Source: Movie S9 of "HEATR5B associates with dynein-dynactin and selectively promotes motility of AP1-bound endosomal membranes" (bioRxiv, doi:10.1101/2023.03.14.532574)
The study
The authors look for proteins that bind the tail of the microtubule motor dynein, and test what one of them, HEATR5B (Heatr5 in Drosophila), does in human cells and fly embryos.

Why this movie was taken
It follows a cargo of dynein, bicoid (bcd) mRNA, in living syncytial blastoderm Drosophila embryos. Fluorescent bcd RNA (Alexa488-labelled, shown in grey) was microinjected and filmed by spinning disk microscopy. There are two panels, one embryo each: a control (from a nos-cas9 mother) and an embryo from a nos-cas9 gRNA-Hr5 1+2 mother, in which Heatr5 is disrupted in the female germline. The caption order suggests control left and mutant right, but the frames shown carry no labels. Apical is to the top; at this stage microtubule minus ends lie apically, above the nuclei, and plus ends extend basally. The movie covers 430 s of real time; the methods give 2 frames/s for bcd RNA. No scale is given.

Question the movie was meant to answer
How does injected bcd RNA move in control embryos and in embryos with disrupted Heatr5, and does its movement differ between them?

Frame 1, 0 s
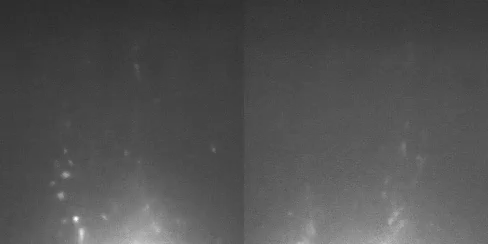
In these embryos thousands of nuclei share one cytoplasm, and each sits beneath a centrosome that anchors microtubule minus ends apically. Work on other injected transcripts and bcd shows that such RNA is packaged into particles and linked to dynein, with dynactin, through the adaptors Egalitarian and BicD. Dynein then walks the particles toward the minus ends, so net transport should be apical, often with pauses and reversals. HEATR5B binds dynein's tail, and related work ties it to AP1-coated endosomal membranes. The experiment asks whether Heatr5 is a general dynein factor, needed even for an RNA cargo, or one restricted to certain cargoes.

At the start, most of the RNA in both embryos is still basal, as a diffuse pool probably close to the injection site. Some has already formed discrete particles on the apical side of that pool: bright puncta in the left embryo (probably the control), fainter, elongated streaks in the right one. Several particles lie in rough apical–basal files, as expected if they follow microtubules between nuclei, and a few faint ones are farther apical. A single frame gives no direction or speed, and the dimmer signal in the right embryo could simply reflect injected dose or focal depth.

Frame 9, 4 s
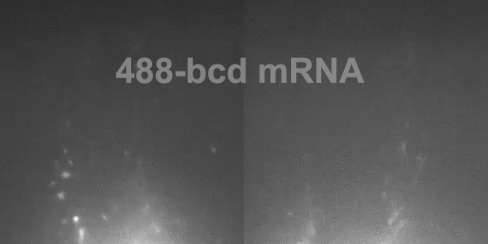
The RNA particles in both embryos have not changed position, brightness or shape over these 4 s, and neither has the diffuse basal pool. This is almost certainly a still image held while the title fades in, so it cannot be read as stalled transport. In other work on this system, dynein-driven RNA particles move at several tenths of a micrometre per second, and even unattached particles jiggle in the cytoplasm. For every particle in two separate embryos to stop so completely would be implausible.

The interval therefore gives no evidence about dynein activity or the effect of losing Heatr5. The title confirms only that the signal in both embryos is the injected bcd mRNA, and it now covers the faint particle farthest apical in the left embryo, which has not necessarily moved or disappeared.

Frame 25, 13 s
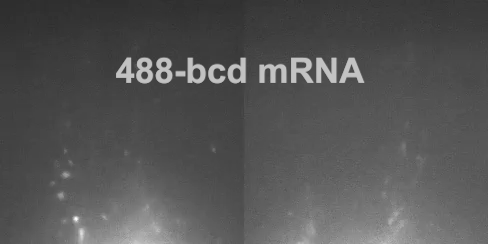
The bcd RNA particles in both embryos still show no movement: the bright puncta of the probable control and the elongated streaks in the other embryo keep the same positions and shapes, and the basal pool is unchanged. Only the title has brightened, which strengthens the earlier reading that this is one held image. Particles that were merely paused on microtubules, or detached from them, should still jitter over 9 s.

Because the labelled times are derived from frame number, this opening hold probably represents no elapsed time in the embryos, and any speeds should be measured from when the particles first move. Until then, the frames say nothing about whether dynein carries the RNA apically, or whether it needs Heatr5 to do so. The arrangement seen at the start remains the baseline: RNA mostly basal, with some particles already on its apical side in both embryos.

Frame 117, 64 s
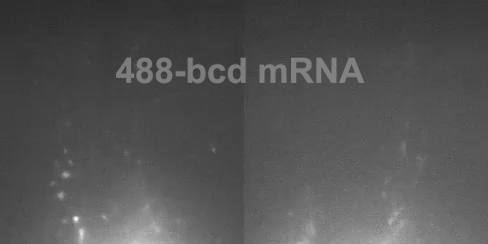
The bcd RNA particles in both embryos are still exactly where they were, with the same shapes and brightness, and the basal pool has not spread or shrunk. Only the title has changed, brightening and then fading, so this remains the held opening image and not a biological pause. Over a nominal 51 s, particles moving at the speeds reported for dynein-driven RNA in other work would have covered many micrometres, and even tethered ones would have jittered. The fluorophore has not bleached at all either, as if no new exposures were taken.

The interval therefore says nothing about dynein activity or its need for Heatr5. If about a minute of labelled time is a hold, the labels do not match embryo time, so speeds should not be calculated from them without correction.

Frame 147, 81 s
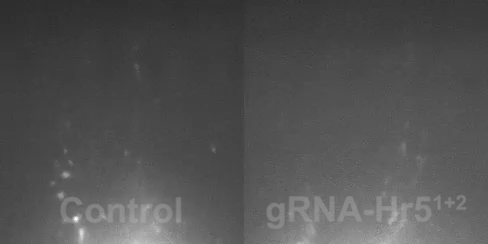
The bcd RNA has not moved in either embryo: every particle and the basal pool match the opening image, so this is still the hold. The farthest-apical particle in the left embryo is visible again in its original place now that the title has gone, confirming that it was only hidden.

New labels settle the genotypes: the left embryo is the control, and the right one comes from a gRNA-Hr5 1+2 mother. Early embryos rely on products loaded by the mother, so disrupting Heatr5 in her germline should deplete the protein here. The fainter, streakier particles therefore belong to the mutant, and their presence shows that bcd RNA can still gather into discrete particles apical to the pool. This does not yet show dynein transport, and the difference in brightness may still reflect injected dose or focal depth.

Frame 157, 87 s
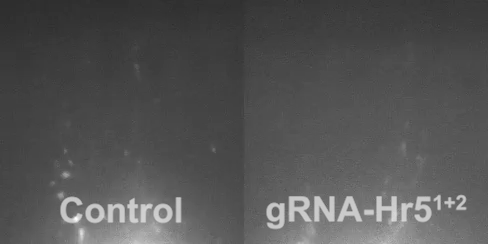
The bcd RNA particles remain frozen in both the control and the Heatr5-disrupted embryo: the control's puncta and the mutant's streaks keep the same positions and shapes, and the basal pool has not spread. Only the genotype labels have brightened, so this is still the held opening image and says nothing about dynein activity in either genotype.

The labels now mask some RNA at the apical edge of the basal pool, including part of a bright control particle and several mutant streaks. Their fading from view is therefore not departure from the pool or disassembly. Once live footage starts, the informative test will be whether particles in the mutant make apical runs as often, as fast and as far as those in the control. Similar runs would argue that Heatr5 is dispensable for dynein's transport of this RNA, whereas fewer or shorter ones would suggest it has a broader role.

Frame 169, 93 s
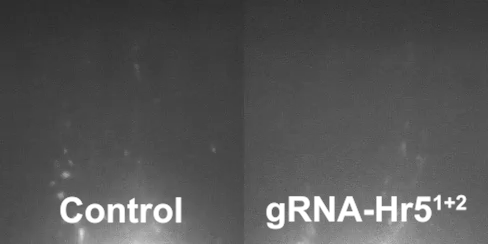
The bcd RNA particles in the control and Heatr5-disrupted embryos still hold exactly the positions and shapes they had at the start, and the basal pools are unchanged. Only the genotype labels have brightened, now to full strength, so this is still the held opening image. The interval therefore gives no information about whether dynein is carrying the RNA or needs Heatr5 to do so.

The label now completely hides the control particle at the apical edge of the pool that was still partly visible through it, so its loss from view is not transport or disassembly. The biological baseline stands: in both genotypes some RNA has formed particles apical to a mostly basal pool, but how those particles got there remains untested.

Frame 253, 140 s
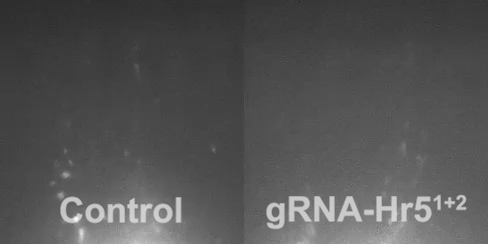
The bcd RNA particles in the control and Heatr5-disrupted embryos still match the opening image in position and shape, and both basal pools are unchanged. Only the genotype labels have altered, now fading, so this remains the held frame and neither genotype has yet been tested for dynein transport. The bright control particle at the apical edge of the pool shows through the fading label at its original place, confirming that it was hidden and had not moved or come apart.

If the hold accounts for all of the nominal 140 s so far, about a third of the labelled 430 s carries no embryo time, so the labels cannot be used directly to time the RNA's movement. The comparison still to be made is whether particles leave the basal pool and run apically in both genotypes.

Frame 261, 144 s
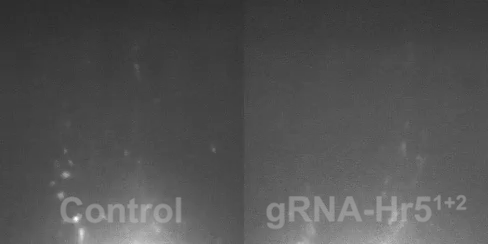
The bcd RNA particles in the control and Heatr5-disrupted embryos have still not moved, and neither basal pool has changed. Only the genotype labels have faded further, so this remains the held opening image and gives no evidence about dynein activity in either genotype.

The fading does expose more of the starting state. In the mutant, a streaky accumulation of RNA at the apical edge of the pool shows through the label, roughly in line with the fainter particles apical to it. In the control, the bright particle at the pool's edge likewise continues the file of puncta above it. Both arrangements would fit RNA entering microtubule tracks from the pool, but position alone cannot separate dynein-driven runs from RNA spreading passively through the cytoplasm between nuclei. Only directed movement of these particles can do that.

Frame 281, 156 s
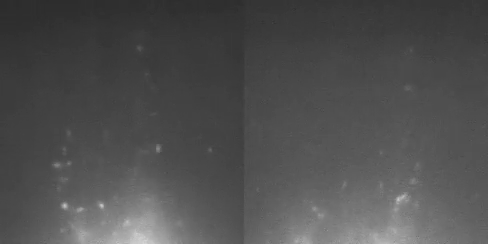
Dynein is probably now carrying bcd RNA apically in both embryos, as live footage has begun and particles in each genotype advance toward the side where minus ends lie. In the control, the farthest-apical particle advances and then holds its place. Another emerges apical to the basal pool, creeps upward, pauses, then advances again. Such run-and-pause behaviour fits microtubule transport, while much of the lateral file of puncta shifts little, so those particles may be tethered or paused.

In the Heatr5-disrupted embryo, one particle climbs apically through several successive frames, far beyond its neighbours. The streaky RNA at the pool's edge also resolves into compact bright puncta that edge apically, which may reflect particle assembly or movement into focus. Sustained directional movement argues against simple diffusion and shows that apical transport can still occur in this embryo. Too few runs are visible to compare their frequency or speed, and residual Heatr5 cannot be excluded.

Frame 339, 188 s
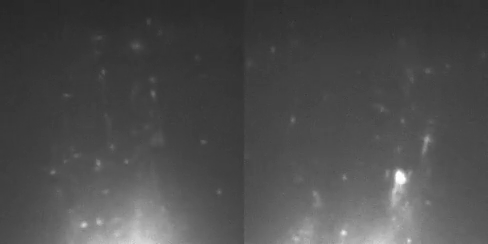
Apical transport of bcd RNA is now clearly under way in both genotypes, so disrupting Heatr5 has not abolished it. In the control, particles leave the basal pool in near-vertical files and populate the apical cytoplasm. The leader of the lateral file, which shifted little earlier, now advances and then slows, while others behind it linger, fitting run-and-pause movement along microtubules.

In the Heatr5-disrupted embryo, an unusually large RNA mass appears at the pool's edge, climbs quickly, then slows, with RNA trailing basally behind it. A smaller tailed particle beside it also advances. The mass may be many RNAs coalesced and pulled by several dyneins, but its brightness could partly come from moving into focus. Because a more apical particle barely moves meanwhile, bulk cytoplasmic flow is a poor explanation. Scattered particles also now appear far apically here. Run speed and frequency remain unmeasured, so a subtle defect is still possible.

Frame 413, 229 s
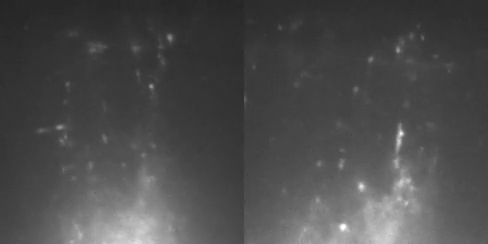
Apical transport of bcd RNA continues in both genotypes, and RNA is now collecting on the side where minus ends lie. In the control, particles climb along near-vertical files. One advances over several successive frames to the apical region, while two diffuse patches already there barely move, perhaps because the RNA has reached minus ends and is retained. A lateral streak beside one file suggests that not every track runs straight apical–basal.

In the Heatr5-disrupted embryo, the large RNA mass creeps, almost stalls, then advances again while stretching into a thin, dimmer streak with a fragment left behind. Motors may be pulling part of it ahead of a lagging part, although drift out of focus could add to the dimming. Elsewhere in this embryo, a small particle makes a long apical run and then pauses, and puncta gather apically. Long runs in both genotypes weaken the case for a general dynein requirement for Heatr5, but speeds and run frequencies still need measuring.

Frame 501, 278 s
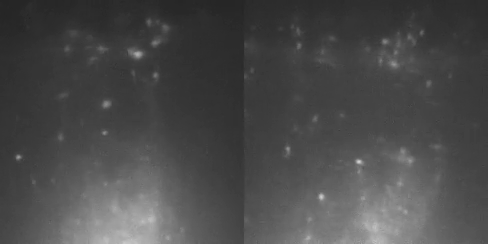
Dynein-driven delivery is probably now building an apical store of bcd RNA in both genotypes. In the control, two near-vertical files of puncta shorten from their basal ends as particles climb. They condense into bright apical patches, and the brightest then stays almost fixed through the rest of the interval. This strengthens the idea that RNA is retained near minus ends. Other injected transcripts are held apically by a dynein-dependent anchor (PMC3985186), but what holds the RNA here is not shown.

In the Heatr5-disrupted embryo, the stretched mass first resolves into a string of puncta, so it probably held several RNA particles following a shared microtubule path. Its leading part becomes compact again, climbs and joins a growing apical cluster. One particle left at its rear does the opposite: from about 251 to 271 s it travels basally over roughly a third of the distance between apical layer and pool, nearly as fast as a typical apical run. Since its former partner climbs at the same time, bulk flow cannot explain both. Injected RNAs are known to move both ways with a net apical bias, and both directions need dynein–dynactin (PMC3985186), so this reversal need not reflect Heatr5 loss. Another bright particle leaves the basal pool in a fast apical run, then slows. Completed delivery is further evidence that this RNA cargo does not strictly need Heatr5, though residual protein remains possible.

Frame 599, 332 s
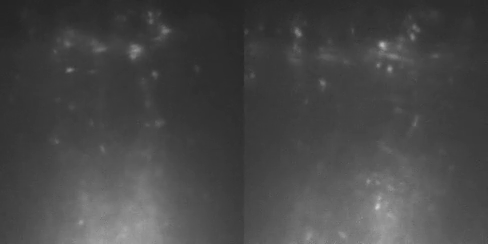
Apical delivery of bcd RNA continues in both genotypes, with arriving particles slowing near the apical layer, where RNA accumulates. In the control, one lateral particle climbs at an uneven pace to just below this layer. A more central particle rests in mid-cytoplasm, shifts basally in a short step at about 307–315 s, then rests again. The apical patches persist.

In the Heatr5-disrupted embryo, one particle climbs steadily through successive frames and then almost stops just short of the apical layer. Close beside it, a fainter particle moves slowly but steadily the other way, toward the pool, until about 312 s. Such opposite motion between neighbours rules out bulk flow as the cause, and it shows that basal movement occurs in both genotypes; detached particles or bidirectional motor activity could explain it. Another particle reaches the apical cluster and becomes nearly stationary there, which resembles the retention in the control. Fresh puncta emerge from the basal pool; one probably accelerates apically as a streak, while others linger, perhaps awaiting motor engagement.

The basal pools dim in both embryos, consistent with export but also with spreading or bleaching. The transport sequence thus looks intact without full Heatr5, though a modest defect cannot be excluded from single embryos.

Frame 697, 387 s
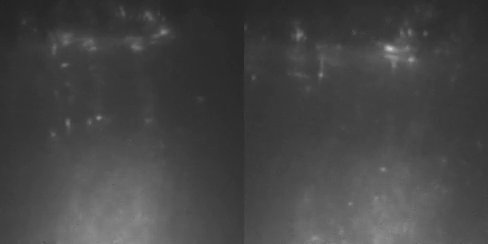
Dynein-type apical delivery of bcd RNA continues in the Heatr5-disrupted embryo. The streak-shaped particle seen earlier in mid-cytoplasm creeps, makes a long apical run, then slows and joins the edge of the apical cluster, strengthening the earlier reading that it was moving apically. A particle near the basal pool waits, then moves upward before fading from view. Another, just below the apical layer, almost stops while RNA stretches apically from it, perhaps along a microtubule. The puncta in the basal pool briefly form a bright clump, then thin out; their fate cannot be followed, so loss of focus may contribute.

In the control, one particle climbs and then stalls beside another that barely moves throughout, with more lingering at a similar depth. They may be paused on microtubules or detached, so incomplete runs are not peculiar to the mutant. RNA remains apical in both embryos, although the brightest control patch spreads and dims. Heatr5 still looks dispensable for this transport, within the limits of residual protein and unmeasured speeds.

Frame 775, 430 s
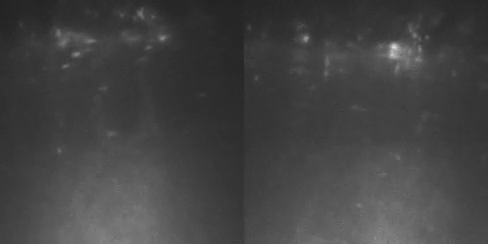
Dynein-type delivery continues to the end in both genotypes, with RNA feeding into apical stores that then hold their place. In the Heatr5-disrupted embryo, a particle appears well below the main apical cluster, advances, and slows at its edge. A file of puncta then occupies much the same path, as if successive particles share a microtubule route; individual identities are uncertain. The cluster brightens and compacts, then partly resolves into separate puncta, so it probably contains several particles. The nearby RNA streak hardly shifts, suggesting retention.

In the control, one mid-cytoplasmic particle makes what looks like a fast run, then slows steadily into the apical patch. Another only creeps apically, and a lateral one drifts basally. The control store's punctate signal is now nearly level, while the mutant's still rises by roughly a tenth, so delivery is not failing without full Heatr5.

Overall, bcd RNA starts, pauses, runs and accumulates apically in both embryos. Among clear runs through the mid-cytoplasm, apical ones outnumber basal ones about 5 to 1 in the control (46 to 9) and 4.5 to 1 in the mutant (68 to 15), and the median apical speed is the same. This argues against Heatr5 being a general dynein requirement. One embryo per genotype and possible residual protein leave room for a modest effect.

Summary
Dynein walks along microtubules whose minus ends lie apically, above the nuclei. Work on similar injected transcripts shows that RNA is linked to it through Egalitarian, BicD and dynactin (PMC6056234). Until about 147 s the movie holds one image, so labelled times are not embryo times; if the caption's 430 s covers only live footage, labelled live intervals are about 1.5 times too short. In the held image, bcd RNA is mostly a basal pool, with some particles apical to it in both embryos.

By 156 s, particles run, pause and resume apically in both. By 188–229 s, files of particles extend from the pool, and in the Heatr5-disrupted embryo a large RNA mass climbs, stalls and stretches. By about 278 s, RNA is gathering apically in both, and the mass has resolved into puncta, one of which ran basally while the rest climbed. From 332 to 430 s, arriving particles slow and join apical patches. At 430 s both embryos hold apical stores, several times brighter than at the start, above dimmer basal pools. Dynein is inferred from direction and run-and-pause movement; it was not imaged or inhibited here.

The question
In the control, bcd RNA leaves the basal pool, moves apically with pauses and occasional reversals, and accumulates near minus ends. In the Heatr5-disrupted embryo it does the same. Clear apical runs outnumber basal ones 46 to 9 in the control and 68 to 15 in the mutant, with the same median apical speed, so I find no transport defect. Compare 144 s (still the starting image) with 229 s (particles en route) and 430 s (apical stores). In a companion movie of the same genotypes (Movie S6), AP1γ-bound particles spread apically in the control but stay almost entirely basal in the mutant, so the disruption can block another cargo. In Movie S8 an antibody against a dynein subunit also keeps AP1γ particles basal. The result fits Heatr5 acting on selected dynein cargoes. One embryo per genotype, unequal starting signal, no scale and possible residual Heatr5 mean that a modest effect is not excluded.

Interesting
1. RNA stays in apical patches after arrival in both embryos (about 278–430 s). Other injected apical transcripts are anchored by a dynein-dependent mechanism (PMC3985186), so the same may apply here. Retention is fairly certain, its mechanism untested in this movie. Test by inhibiting dynein or depolymerising microtubules after arrival, and by photobleaching patches to measure exchange.

2. The large RNA mass in the mutant stretches and resolves into puncta (229–278 s). Several particles may share a track, pulled unevenly by different motor teams; injected RNA is known to form large multi-copy particles, unlike the single-copy endogenous ones studied for hairy (PMC3985186). Confidence is moderate, since focus changes contribute. Two-colour RNA, microtubule labelling and faster volumetric imaging would test this; more embryos would show whether it depends on Heatr5.

3. Some particles stall or move basally while neighbours climb, in both embryos (for example the mutant at 251–271 and 276–312 s, the control at 307–315 s). For other injected RNAs, motion in both directions needs dynein–dynactin (PMC3985186); detachment or kinesin are alternatives. Confidence is high that reversals occur, low on cause. Track particles with labelled adaptor and dynein, then inhibit dynein or reduce kinesin-1.

